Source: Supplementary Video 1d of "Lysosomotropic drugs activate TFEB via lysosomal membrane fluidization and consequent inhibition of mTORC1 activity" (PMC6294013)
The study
The authors treat cultured human cancer cells with drugs that accumulate in lysosomes (such as siramesine, sunitinib and chloroquine) and study how these drugs affect the lysosomal membrane, signalling from the lysosome, and the location of TFEB in the cell.

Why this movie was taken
It belongs to a set of five (1a-e) following calcium in U2OS human osteosarcoma cells without drug, with siramesine (10 µM) or with chloroquine (100 µM), and in cells pre-treated with the cell-permeable calcium chelator BAPTA-AM (10 µM, 30 min). This one is a BAPTA-AM movie; the drug is probably siramesine, judging by the order of the set, but the available legend is cut off before saying so. Cells were loaded with Fluo-8-AM (3 µg/ml, 30 min), a dye that is brighter when calcium is higher. Single greyscale panel, InCell Analyzer fluorescence microscope. Printed clock 00:00 to 15:00 (min:s); the legend says one image every 30 s, but the file has 46 frames, which suggests about 20 s. No scale bar is given.

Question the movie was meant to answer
Does the calcium dye signal change over 15 min in chelator-treated cells, and if so when and in which cells?

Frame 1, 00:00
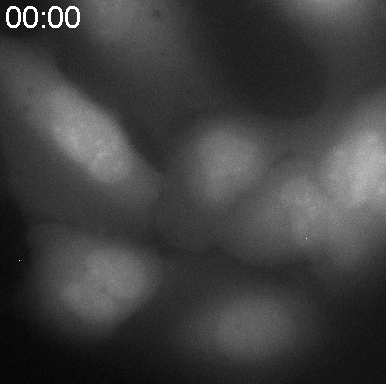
These U2OS cells hold cytosolic calcium near 100 nM, as most resting cells do, by pumping it out across the plasma membrane and into the ER; lysosomes form a smaller, acidic store. In other work, calcium leaving lysosomes through channels such as TRPML1 activates calcineurin, which dephosphorylates TFEB and lets it enter the nucleus. A lysosomotropic drug, probably siramesine here, becomes trapped in acidic lysosomes and could disturb this store or the membrane around it. The test is whether BAPTA, freed inside the cells by esterases, binds released calcium fast enough to keep Fluo-8 from reporting a rise.

At the start the cells look quiescent: Fluo-8 is spread diffusely through each one, with no obvious local calcium hot spot, and the cells are still spread and touching their neighbours. The signal is strongest over the central, probably nuclear, region and fades toward the thin margins. Fluo-8 enters the nucleus, and the cell is thickest there, so this need not mean higher nuclear calcium. The elongated cell and the cluster opposite it are brighter than their neighbours, but with a single-wavelength dye, loading, thickness and focus could explain that as well as calcium. Each cell's own starting level is therefore the baseline.

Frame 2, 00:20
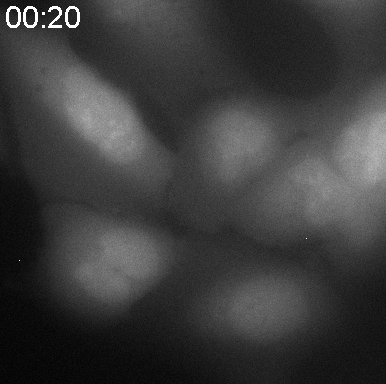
The cells are still holding calcium near their starting level: in each one that can be followed, Fluo-8 keeps about the same brightness and the same diffuse spread, strongest over the centre. The elongated cell keeps its outline and the faint texture in its central region, with no new hot spot or front of signal crossing it. All the cells are displaced together by the same amount without changing shape or contacts, so this is a shift of the stage, not migration.

A flat signal this early does not yet show that BAPTA is working. IP3-driven release from the ER typically peaks within seconds to tens of seconds, and no sustained rise of that kind is seen here, though a spike lasting a few seconds could fall between frames. A lysosomotropic drug must first accumulate in acidic lysosomes, so any release it causes would probably come later, and the time of drug addition is not given.

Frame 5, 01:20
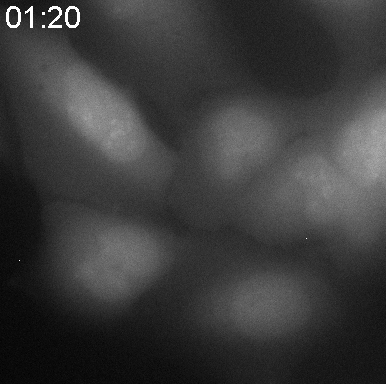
No cell releases enough calcium to register over this minute: no cell brightens on its own, and no wave or hot spot appears in the elongated cell, the cluster or the isolated cells. The one brighter image, at 01:00, lifts the empty spaces as much as the cells, so it is illumination, not calcium. Fluo-8 instead dims by about 5-8% in the elongated, central, lower left and cluster cells and by about 2% in the lower right cell. A loss shared by separate cells, without any preceding rise, is more likely to be bleaching, focus or dye leaving the cells than a coordinated fall in calcium, although slow buffering by BAPTA cannot be excluded. The cleft across the centre of the lower left cell also softens, which suggests a small focus change that may add to the dimming.

The cells keep their contacts, so there is no sign of shrinkage or blebbing. If drug is already present, either its effect on lysosomes has not begun or BAPTA is absorbing what escapes; this movie alone cannot yet separate the two. A later rise should be judged against this slowly falling baseline.

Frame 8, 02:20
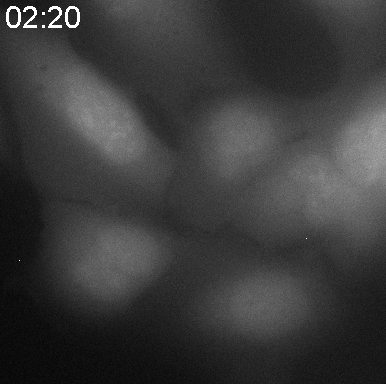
The cells still show no calcium rise. Over this minute Fluo-8 falls by a further 8-10% in the centres of the elongated, central and lower left cells and by about 4% in the lower right one. No cell departs upward from its neighbours, and no wave or lasting hot spot appears; the faint bright flecks in the middle of the elongated cell were there before and only fade.

The thin seam between the elongated and lower left cells stays distinct, or becomes slightly clearer, while the thick centres lose texture, so the focal plane has probably moved a little toward the substrate. That, with bleaching or dye loss, can explain the dimming without any fall in calcium. The elongated cell's cytoplasm holds two small dye-poor spots, both present since the start and unchanged in size and contrast. They could be vacuoles, large vesicles or lipid droplets, but they give no evidence of lysosomal swelling.

A faint bright thickening begins to appear along the free margin of the lower left cell, probably a small ruffle, while cell contacts hold. Any calcium leak so far is too small, too brief or too well buffered by BAPTA for Fluo-8 to report.

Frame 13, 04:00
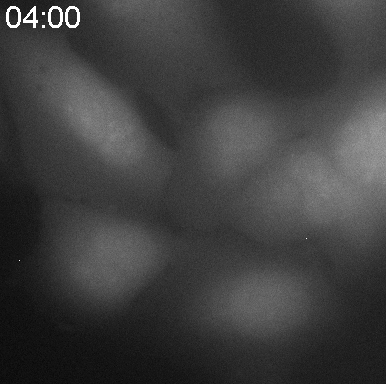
The cells still show no calcium rise as they reach four minutes. Fluo-8 falls by about 13% in the centre of the elongated cell, 8-9% in the central and lower left cells, about 3% in the cluster cell nearest them and hardly at all in the lower right cell. No wave, spike or new hot spot appears at any sampled time.

The empty spaces between cells brighten as the centres dim, and most of that gain falls within this interval. Dye leaving the cells, or light spreading from thick regions as they go out of focus, could do this; bleaching alone could not. The elongated cell's centre loses its sharp edge and fine texture while its thin margins and the seam with the lower left cell change little, which again fits focus sitting nearer the substrate. An even fall in cytosolic calcium should dim thin and thick parts alike, so the larger loss in the elongated cell is probably not a calcium event of its own.

Its two dye-poor spots have not grown or multiplied, so vacuolation is not visible. The lower left cell is active at its free margin, where a bright fold, probably a membrane ruffle, persists from about 03:00. Its contacts hold. BAPTA may be buffering a leak, but little or no release would look the same.

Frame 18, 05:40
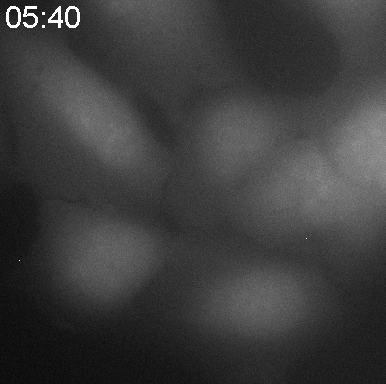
The cells still show no calcium rise as they near six minutes. Fluo-8 dims by another tenth over the thick centre of the elongated cell and by about 5% in the central cell and the brightest cluster cell, while the lower cells and the nearer cluster cell stay within about 3% of their earlier levels. No cell brightens at any sampled time, and no wave crosses one.

The elongated cell's centre loses contrast while the thin seam between it and the lower left cell becomes slightly sharper. This favours focus moving toward the substrate over this interval, with bleaching or dye loss probably adding to the dimming, rather than a calcium fall confined to that cell. The empty spaces, which had been brightening, now hold steady.

The elongated cell's two dye-poor spots keep their size and contrast, so they do not show lysosomal swelling. The bright fold on the lower left cell's free margin is still there, consistent with an active cell edge. Cells keep their contacts and spread shape, so any calcium leak remains below what Fluo-8 can report with BAPTA present.

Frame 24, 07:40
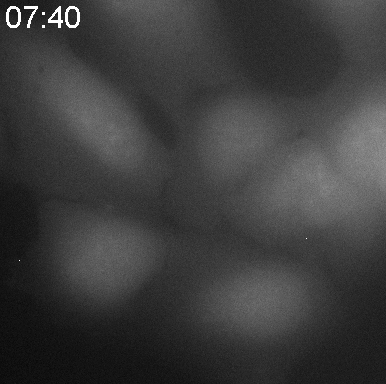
The cells pass the midpoint of the recording without a calcium rise. Fluo-8 drifts 2-5% lower in the elongated, central and lower left cells and in the brightest cluster cell, and holds in the lower right cell, with no spike or wave at any sampled time. The decline is now much slower than in the first four minutes, so whatever removes signal, probably focus drift with bleaching or dye loss, is running out.

The length of the quiet period adds something. BAPTA slows and blunts a calcium transient, but it is a finite buffer: a sustained leak that outpaced the pumps would gradually fill it, and free calcium would then climb. No such climb is visible, so any leak is probably small, brief, cleared by pumps, or not yet enough to fill the chelator.

The elongated cell's two dye-poor spots stay the same size. On the free margin of the lower left cell the bright fold thins and stretches along the edge, as a ruffle would, so this cell's edge is still moving with BAPTA inside. Contacts and spread shape persist.

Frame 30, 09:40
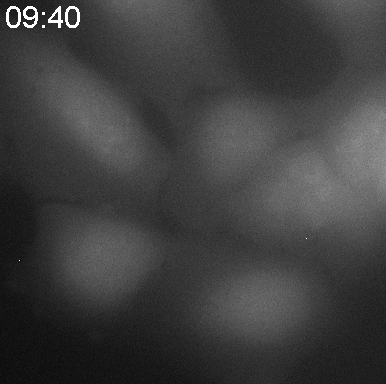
The cells still show no calcium rise as they near ten minutes, and the long decline in Fluo-8 has now essentially stopped. The elongated, central, lower and cluster cells all stay within about 1-2% of their 07:40 levels, no more than the flicker between images. At no sampled time does a cell brighten on its own, and no wave passes between neighbours.

A fall that slows and stops fits focus settling, or an early dye loss running its course, better than steady bleaching, which would continue. A calcium fall to a new BAPTA-buffered level would also flatten, so the shape does not exclude it.

The quiet signal concerns calcium averaged through the cell's depth. BAPTA binds calcium fast enough to confine it close to an open channel, so a brief leak beside a lysosome could escape detection here. What the movie argues against is a large, sustained rise through the cytosol.

The elongated cell's dye-poor spots are not enlarging. New bright knots appear on the lower left cell's free margin, farther along than the earlier fold, probably fresh ruffles. The cells remain spread and in contact, with no blebbing.

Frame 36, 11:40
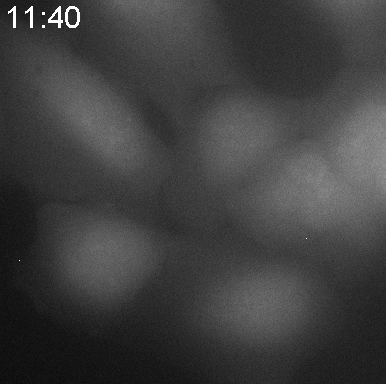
The cells approach twelve minutes without a calcium transient, but Fluo-8 has begun to edge up: by about 1-2% in the elongated and central cells and 3-4% in the lower left cell and the nearer cluster cell, judged against the empty space. The change is slow and shared, no wave crosses a cell border, and it is too small for this single-wavelength dye to distinguish calcium from focus, shape or illumination.

The near-steady signal also bears on calcium entry. In other cells, emptying the ER opens Orai channels in the plasma membrane, and BAPTA can prolong that entry by weakening the channels' calcium-dependent inactivation. Large, lasting entry should lift Fluo-8 strongly, so it is unlikely here, though a small inflow could still be buffered or pumped out.

This movie has no calcium ionophore step to prove the dye can still respond, so BAPTA's effect must be judged against the matching movie without chelator. The knots on the lower left cell's free margin persist and shift along it, so its edge remains active. Contacts and spread shape persist.

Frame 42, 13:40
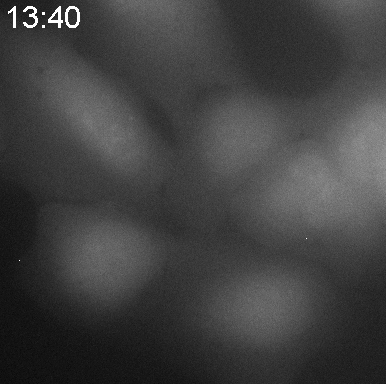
The cells still show no calcium transient with little more than a minute left. Fluo-8 continues its slow upward creep, gaining about 1-3% in the elongated, central, cluster and both lower cells since 11:40. The rise is gradual and similar in separate cells, with no wave; a small unbuffered calcium rise is possible, but focus, cell thickness or illumination could do the same. A bright fleck at the edge of the elongated cell's centre becomes a little clearer without spreading, so it is probably a dye-rich structure, not a release site.

The near-steady dye also says something about the plasma membrane. If it had become leaky, calcium, which is roughly ten thousand times higher outside, would probably have overwhelmed BAPTA, and Fluo-8 would then have escaped. No cell flares or empties, so none of those visible has probably lost its barrier. The lysosomal membrane is a different matter: damage there could release enzymes or protons that this dye does not report, and BAPTA could hide the small amount of calcium released with them.

The elongated cell's dye-poor spots are no larger. The knots on the lower left cell's free margin fade and its edge becomes smoother, while contacts and spread shape persist.

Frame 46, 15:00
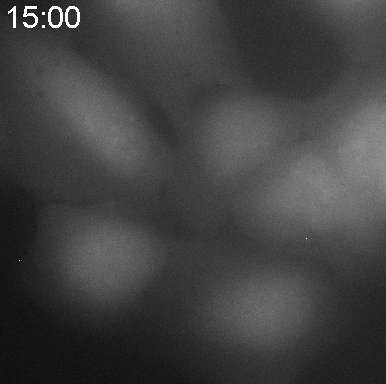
The cells finish the 15 minutes without a calcium transient. Fluo-8 ends level with, or about 1% above, its 13:40 value in the elongated, central and lower cells, with no spike, wave or lasting new hot spot. The centre of the lower right cell moves slightly while the other cells stay in place, so small brightness differences around it come from that cell's own shift.

The lack of a large rise fits the chemistry of the two molecules. BAPTA binds calcium about as fast as Fluo-8 and somewhat more tightly, and cells usually concentrate it far above the 10 µM applied, so it probably captures most of any modest release before the dye can. It removes the free calcium signal without necessarily stopping the leak. In other cells BAPTA-AM largely blocks the TFEB entry into the nucleus that lysosomal calcium drives (PMC4931332). That link is inferred here; TFEB is not visible. BAPTA also inhibits the glycolytic enzyme PFKFB3 without needing calcium (PMC10491774), so not every effect of it proves a calcium step.

Across the movie Fluo-8 falls for about eight minutes, levels off, then recovers by about 3-8% from its low. Focus drift, dye loss and bleaching probably explain the fall; the small recovery has no clear cause.

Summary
Resting U2OS cells keep cytosolic calcium low by pumping it out and into the ER, while lysosomes hold a smaller, acidic store. In other work, calcium released from lysosomes activates calcineurin, which sends TFEB to the nucleus, and BAPTA-AM largely blocks this (PMC4931332). A lysosomotropic drug, probably siramesine here, could disturb that store, while BAPTA inside the cells should capture calcium before Fluo-8 reports it.

At 00:00 Fluo-8 is diffuse and strongest over the thick cell centres. It then dims for about eight minutes, fastest in the first four, while nuclear-region texture and the lower left cell's cleft blur and the empty spaces brighten, mostly before 04:00. Levels are flat from about 07:40 to 09:40, then creep up by about 3-8% by 15:00. Focus drift, dye loss and bleaching probably explain the fall; the recovery is too small to assign. No cell shows a wave, spike or large sustained rise, and all stay spread and in contact. The lower left cell makes small, probably ruffling folds at its free margin from about 02:20 until about 13:00. The cells therefore show no large, lasting cytosolic calcium rise, but a small or local leak could go unseen.

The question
The Fluo-8 signal does change, slowly. Judged against empty space, it falls from 00:20 to about 09:40 by 38% in the elongated cell, about 30% in the lower left cell, 25-30% in the central and brightest cluster cells, 15% in the nearer cluster cell and 8% in the lower right cell. All then recover slightly, by 3-8% of their low. No cell has an abrupt rise at any sampled time.

The movie answers whether and when the signal changes clearly for large rises, and only partly for calcium itself, because focus and dye loss also alter brightness and brief spikes could fall between frames. In the companion movies without chelator, one siramesine cell about doubles its signal after 10 min as it draws away from its neighbour, and one chloroquine cell rises more than twofold, mostly after 12 min; most of their neighbours change far less. Nothing of that size occurs here. That agrees with BAPTA blunting a drug response, but so few cells respond without chelator that one small field cannot prove it. Untreated cells stay level except one that brightens by about a quarter as it contracts, so shape also matters. The drug here and its time of addition remain unconfirmed.

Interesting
1. The brightest cells dim most, while the lower right cell barely changes, so the cells' levels converge. Uniform bleaching would remove a similar fraction from each. Focus may explain it, but BAPTA could still be lowering calcium in some cells. Low confidence; a ratiometric dye such as Fura-2 with autofocus would test it.

2. The elongated cell has two small dye-poor spots in its cytoplasm from start to finish. They keep their size and contrast but move slightly apart. They could be vacuoles, large endolysosomes or lipid droplets. Confident the spots are real, unsure what they are; co-imaging LysoTracker or LAMP1 and a lipid dye, with z-stacks, would identify them.

3. The lower left cell's free margin forms bright folds that appear, travel along the edge and fade, so its edge stays active with BAPTA inside. They are probably actin ruffles. Moderate confidence; a LifeAct marker and untreated cells would show whether calcium buffering changes them.

4. The lower left cell's bright central region is crossed by a dim cleft at 00:00 that softens in the first minutes. It could be a folded or lobed nucleus, or two nuclei pressed together. Its loss is probably defocus, not reshaping. Low confidence; Hoechst with a lamin marker in z-stacks would distinguish these.

